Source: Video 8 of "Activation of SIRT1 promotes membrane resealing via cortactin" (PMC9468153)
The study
The authors injure the plasma membrane of cultured cells and isolated mouse muscle fibres with a laser, film the response, and test the roles of the deacetylase SIRT1, its activator resveratrol and the actin-binding protein cortactin.

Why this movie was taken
It belongs to a set comparing vehicle and resveratrol in C2C12 mouse myoblasts given control or Sirt1 siRNA for 48 h. From the order of citation, this one should be Sirt1 siRNA plus resveratrol; the file itself carries no label. Green is FM 1-43, a membrane-impermeable dye in the medium, used to monitor entry into injured cells. The red cross should mark the laser target (a 1 µm × 1 µm area, 405 nm, 15 repeated irradiations over about 20 s). Single confocal panel, 100× objective. By the methods, imaging was every 5 s, from 20 s before injury to 4 min after; no clock or scale bar is visible.

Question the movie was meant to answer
In a Sirt1-knockdown cell treated with resveratrol, does FM 1-43 signal change after laser injury, where, and over what time?

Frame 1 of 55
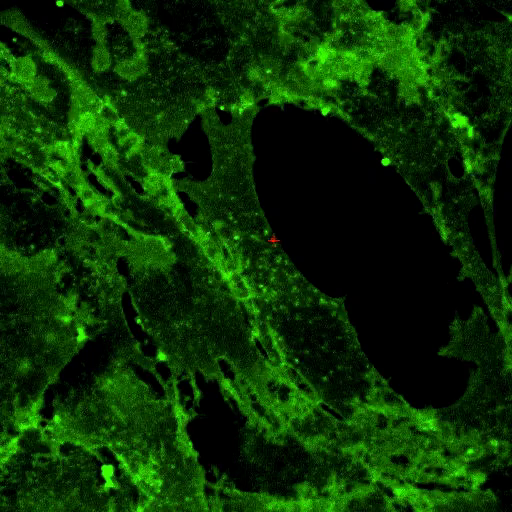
These are C2C12 myoblasts, packed closely around a cell-free gap, and the target sits on the free edge of one cell that borders it. FM 1-43 barely fluoresces in water but brightens in lipid, so the gap is dark although dye fills the medium. The dye inserts into the outer leaflet and cannot cross an intact bilayer. Signal is therefore strongest where neighbouring membranes overlap or fold along cell contacts, while the targeted cell's thin margin is dim. Its scattered puncta are probably endocytosed vesicles or small surface folds. The darker oval farther along this cell, away from the target, is probably its nucleus, with little dye-accessible membrane.

A laser hole would let dye reach internal membranes, and brightening would continue until the hole closed. In other work, calcium entering through a wound drives repair through vesicle fusion, annexins, dysferlin and cortical actin remodelling. SIRT1 can deacetylate cortactin, favouring its binding to actin filaments. If resveratrol aids repair through SIRT1, knockdown should blunt that benefit and let more dye in.

The targeted cell now looks intact: its edge is smooth and continuous, and no dye is concentrated at the target. By the stated timing this is the pre-injury baseline, against which later signal must be judged.

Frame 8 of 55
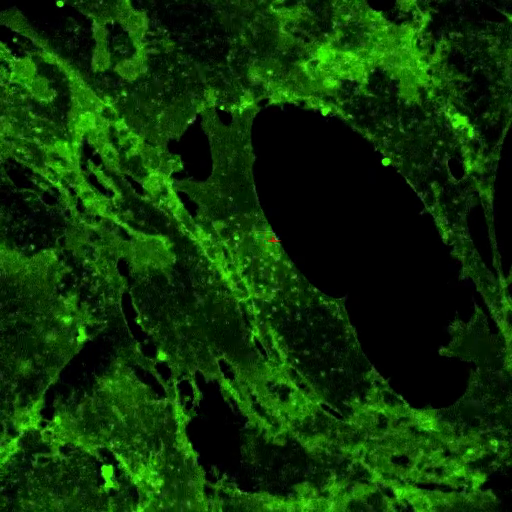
The laser has breached the targeted myoblast's plasma membrane, and FM 1-43 is probably entering and binding internal membranes. Dye signal beside the target was at baseline until about frame 5, rose in frame 6, and has now roughly doubled as a diffuse haze around the wound. At 5 s intervals this is within roughly 15 s of the expected first pulse, so irradiation may still be running and repair cannot yet be judged.

The haze is centred on the wound and reaches a similar distance along the free edge both ways, but it is brighter on the puncta-rich side toward the presumed nucleus. Probably that cytoplasm holds more endoplasmic reticulum and vesicles for dye to bind. The cell's thin, dim part beyond the haze, and the cytoplasm near the nucleus, are both still at baseline, as expected if dye must travel from one entry point. Vesicles fusing at the wound could add signal, but the haze alone cannot separate that from influx.

Neighbouring cells show no comparable rise, which argues against general dye loading. The free edge has not retracted, so the damage looks local.

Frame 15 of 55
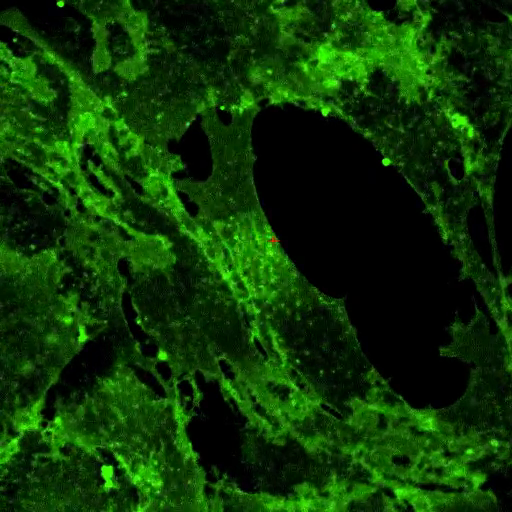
FM 1-43 keeps accumulating in the injured myoblast, so its membrane probably has not resealed. If irradiation lasted about 20 s, it ended near frame 9, yet signal keeps rising through frames 11 to 15, roughly 50 s after the first pulse, and the cell as a whole has gained about three times as much dye as in frame 8. Dye already inside could still be redistributing, but that alone would not easily explain a rise across the whole wound-side cytoplasm.

The haze has resolved into puncta and short strands running along the cell. Dye is probably binding vesicles and elongated organelles such as endoplasmic reticulum or mitochondria. Signal fades gradually toward the presumed nucleus, which stays dark, as expected if membranes near the wound capture dye first. No compact cap marks a repair patch.

On the other side, strong signal drops at a sharp line, but the dim sheet just beyond it has also begun to brighten, by about half. The sheet is therefore probably a thin part of the injured cell that dye is now reaching. Puncta already thinned out at this line before injury, so it probably marks where organelle-rich cytoplasm gives way to organelle-poor cytoplasm, its sharpness exaggerated by video compression.

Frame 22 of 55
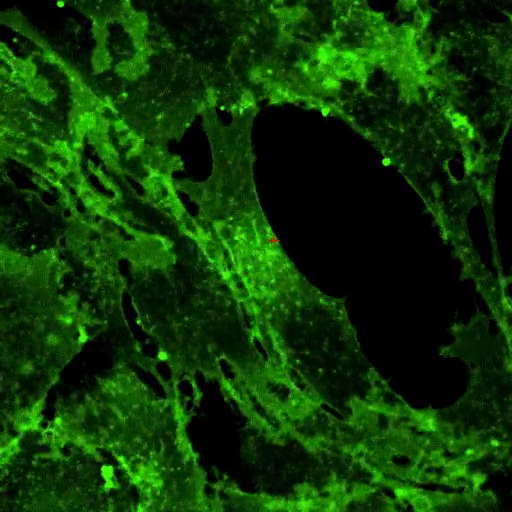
The injured myoblast is still gaining FM 1-43 about 85 s after the first expected pulse, and probably more than a minute after irradiation ended, so fast, complete resealing looks unlikely. Its total gain is about half as large again as in frame 15. Signal fills in between the earlier puncta and strands, and the brightest cytoplasm lies just beside the wound on the nuclear side, grading into the dark nuclear region. Dye is also reaching the cytoplasm at the nuclear border.

On the other side the sharp line has faded because the dim sheet beyond it is filling too, to nearly twice its baseline, and its far end has started to rise. Labelling is thus advancing along the cell in both directions from the wound, which confirms that the sheet belongs to the injured cell. Cells across the neighbouring contacts have hardly changed.

Because near-wound signal is still climbing while distant membranes brighten, spread of dye already inside cannot explain everything. A slow leak fits best, though endocytosis of labelled surface membrane could contribute. The free edge holds its shape and no distinct cap has formed at the target: the cell is leaky but not collapsing. Whether SIRT1 loss prolongs entry needs the control movies.

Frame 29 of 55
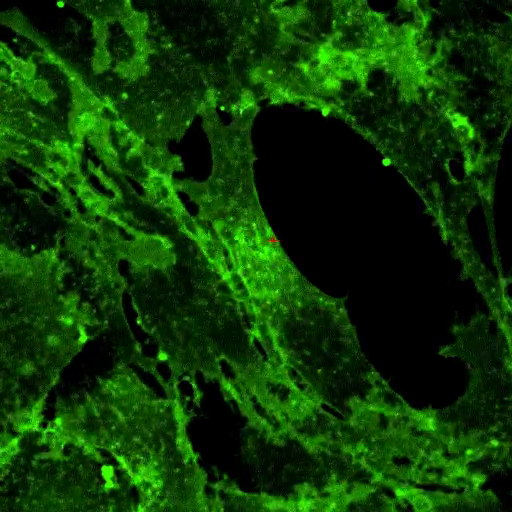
The injured myoblast keeps taking up FM 1-43 about 120 s after the first expected pulse, with its total gain up by roughly a quarter over the last 35 s. Near the wound, separate puncta and strands have merged into a more continuous bright patch as more internal membrane binds dye, although a small focus change could also blur the puncta together.

The added signal is no longer concentrated there. Cytoplasm farther off, toward the presumed nucleus and in the thin sheet on the other side, is gaining as much or more, so the labelled zone is moving outward both ways. The cytoplasm bordering the nucleus is brighter, while the nucleus itself remains much darker. Membranes next to the wound are probably approaching the most dye they will hold, letting more pass to membranes beyond. Such an advance needs dye inside the cell but cannot by itself show whether the hole is still open; the rise in the cell's total makes some continued entry likely.

The bright patch could also include vesicles gathering or fusing for repair; with FM 1-43 alone, it cannot be called a repair cap. The free edge has neither retracted nor blebbed, so the cell tolerates the wound mechanically.

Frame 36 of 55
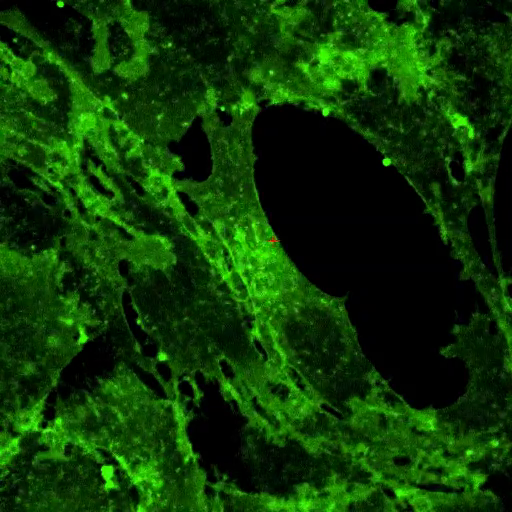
Dye uptake in the injured myoblast has shifted outward: about 155 s after the first expected pulse, FM 1-43 near the wound has barely risen in 35 s, yet cytoplasm toward the presumed nucleus and in the thin sheet on the other side has gained clearly. The cell's total is up by more than a fifth, nearly as much as in the previous interval, so net uptake has not stopped. Its near-wound membranes are probably close to the most dye they will hold, while dye still reaches membranes farther away.

The dark oval is now bordered by brighter cytoplasm along its sides, which strengthens its reading as a nucleus, since membranes around it take dye while its interior holds few. In the thin sheet, fine strands have appeared, probably elongated organelles picking up dye at a distance from the wound. The apparent merging of puncta near the wound varies between neighbouring frames, so it is weak evidence for vesicle fusion.

Neighbours across the cell contacts remain nearly unchanged, which argues against a general brightness or focus change. The free edge keeps its outline and no distinct cap has appeared. A near-wound plateau alone cannot distinguish late resealing from saturation; the continuing gain elsewhere favours a small remaining leak.

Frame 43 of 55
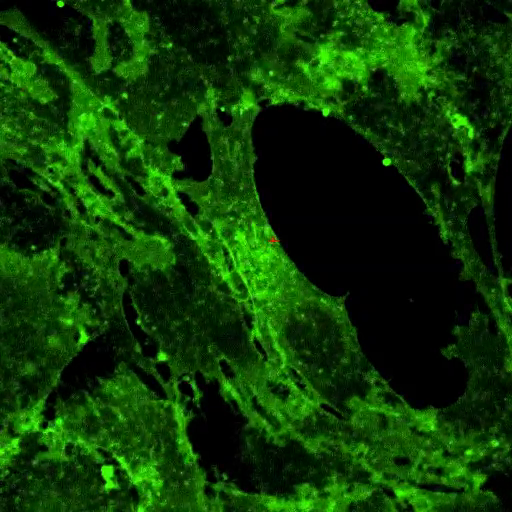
The injured myoblast is near a plateau only beside the wound: by about 190 s after the first expected pulse, FM 1-43 there is hardly stronger than 35 s earlier. Farther away it is still loading. Cytoplasm along the free edge and around the presumed nucleus is brighter, the region beyond the nucleus has begun to fill, and the thin sheet on the other side now carries nearly three times its baseline signal next to the wound, with distinct strands farther out. The cell's total has risen by about a seventh, somewhat less than in the previous interval, so net uptake is slowing but continues.

The oval now stands out as a compact nucleus. Part of the broad dark area that surrounded it was therefore dye-poor cytoplasm that is only now being labelled.

Bound dye is retained, so lasting brightness beside the wound does not itself mean the hole is open. The gain in distant membranes, without any loss near the wound, is harder to explain by redistribution alone and suggests that some dye still enters. A narrowing hole or a small persistent leak would both fit. The free edge remains smooth, with no distinct cap, so closure, if it occurred, left no visible structure here.

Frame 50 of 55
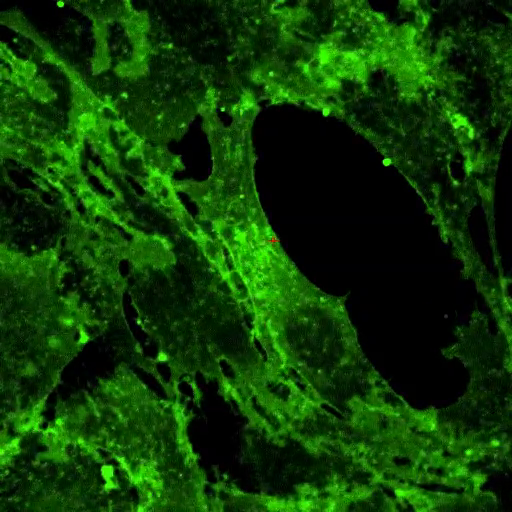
The injured myoblast is still slowly loading FM 1-43 about 225 s after the first expected pulse. Its total gain is up by about an eighth on 35 s earlier, a rise spread over many frames and larger than the flicker between them. Signal beside the wound creeps up only slightly; the clearer gains are far from it, in cytoplasm beyond the nucleus and at the far end of the thin sheet, where bright strands run along the cell's narrow arm. Dye has therefore now reached both ends of the visible cell.

The nucleus stays darker than the cytoplasm that now surrounds most of it. Its slight brightening probably comes from labelled membrane above and below it, or from folds of its envelope. Cells across the contacts have changed little, so the dye load remains confined to the wounded cell.

Distant filling can continue after a hole closes, as dye moves between membranes, but the near-wound membranes are not losing signal in exchange. A small leak therefore remains more likely than complete resealing, though the hole itself is not resolved. The smooth free edge shows that the cell has survived mechanically so far. Whether Sirt1 knockdown enlarged or prolonged uptake requires the matched controls.

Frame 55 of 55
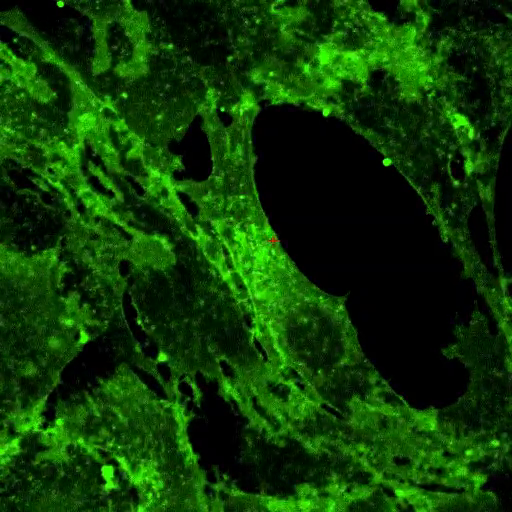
The injured myoblast ends the movie, about 250 s after the first expected pulse, with FM 1-43 uptake slow but not stopped. In the last 25 s its total gain rose by about 5%, at roughly a third of the rate seen between frames 8 and 15. Signal now extends through the whole visible cell, including the thin sheet, while adjoining cells have gained less than a tenth as much. The nucleus is still the darkest part, and the free edge has not retracted or blebbed.

For this cell, then, the answer is yes: dye entered beside the wound within seconds, near-wound loading slowed after roughly two minutes, and labelling then spread both ways along the cell until the end. In other myoblasts, a plateau in dye has been read as repair and unabated increase as failure (PMC7432481); this cell lies between, with a leak that probably narrowed without clearly closing. That fits delayed repair, as expected if resveratrol cannot help without SIRT1, but dye binding and spread could also shape the curve.

In earlier work, control C2C12 cells formed a convex membrane patch over the wound, while Sirt1-siRNA cells became concave there (PMC6594621). Neither deformation is clear here. One cell cannot show dependence on SIRT1; that needs measured uptake across many cells against control siRNA and vehicle.

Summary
FM 1-43 brightens in lipid and cannot cross an intact bilayer, so a membrane hole lets it label a cell's internal membranes. Before injury (frames 1–4), the targeted myoblast held only scattered puncta. Dye signal first rose at the wound in frame 6, about 5 s after the first expected pulse, and roughly doubled there by frame 8. By 50 s (frame 15) it lit puncta and strands, probably vesicles and elongated organelles. By 120 s (frame 29) these had merged into a bright patch beside the wound.

Near-wound gain then slowed, but labelling kept spreading both ways along the cell: around the dark nucleus and past it, and through a thin, initially dim sheet on the other side, which brightened about threefold. Only about 60% of the cell's final dye gain was present at 120 s and 85% at 190 s (frame 43). A small rise continued to frame 55. Adjoining cells gained less than a tenth as much. The free edge neither retracted nor blebbed. Entry probably narrowed, but no clear stop is visible. SIRT1 and cortactin were not visible.

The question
Yes, FM 1-43 signal changes. It starts beside the wound within about 5–10 s (frames 6–8), rises strongly there through frames 15–29, and slowly thereafter. More distant cytoplasm fills later, from about frame 15 onward, and is still gaining at frame 55.

The movie answers where and when clearly for this cell, though times rely on the stated 5 s interval and the treatment on citation order. It answers the repair question only partly. In C2C12 cells, Sirt1 siRNA is known to increase dye entry after laser injury (PMC6594621), and the long rise here fits poor resealing despite resveratrol. Measured the same way, near-wound gain at the end was about 65, 50, 100 and 125 intensity units in Supplementary Videos 5, 6, 7 and 8. If these are control vehicle, control resveratrol, Sirt1-siRNA vehicle and Sirt1-siRNA resveratrol, the order fits no rescue by resveratrol after knockdown. These are single cells, with labels inferred and some whole-field brightness drift, so quantified replicates are still needed.

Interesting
1. Dye advances from the wound as a slowing wave in both directions. Half of the final gain is reached at about 20, 45, 90 and 130 s in successively farther zones. Diffusion hindered by binding to membranes would do this, as would a prolonged leak; because near-wound signal does not fall as distant signal rises, continued entry is probable. Washing out dye, or adding a second impermeable dye late, would separate these.

2. The thin sheet beside the wound fills with dye after a delay similar to that on the nuclear side, so it is almost certainly part of the injured cell. The sharp early step there coincides with a pre-injury border between puncta-rich and puncta-poor cytoplasm, and compression may exaggerate it. Organelle markers would show whether fewer internal membranes explain its weaker signal.

3. The dark area around the nucleus shrinks to a compact oval as dye arrives, so much of it was unlabelled cytoplasm. The oval brightens only slightly, probably from membrane above and below it. A nuclear marker and z-stacks would test this.

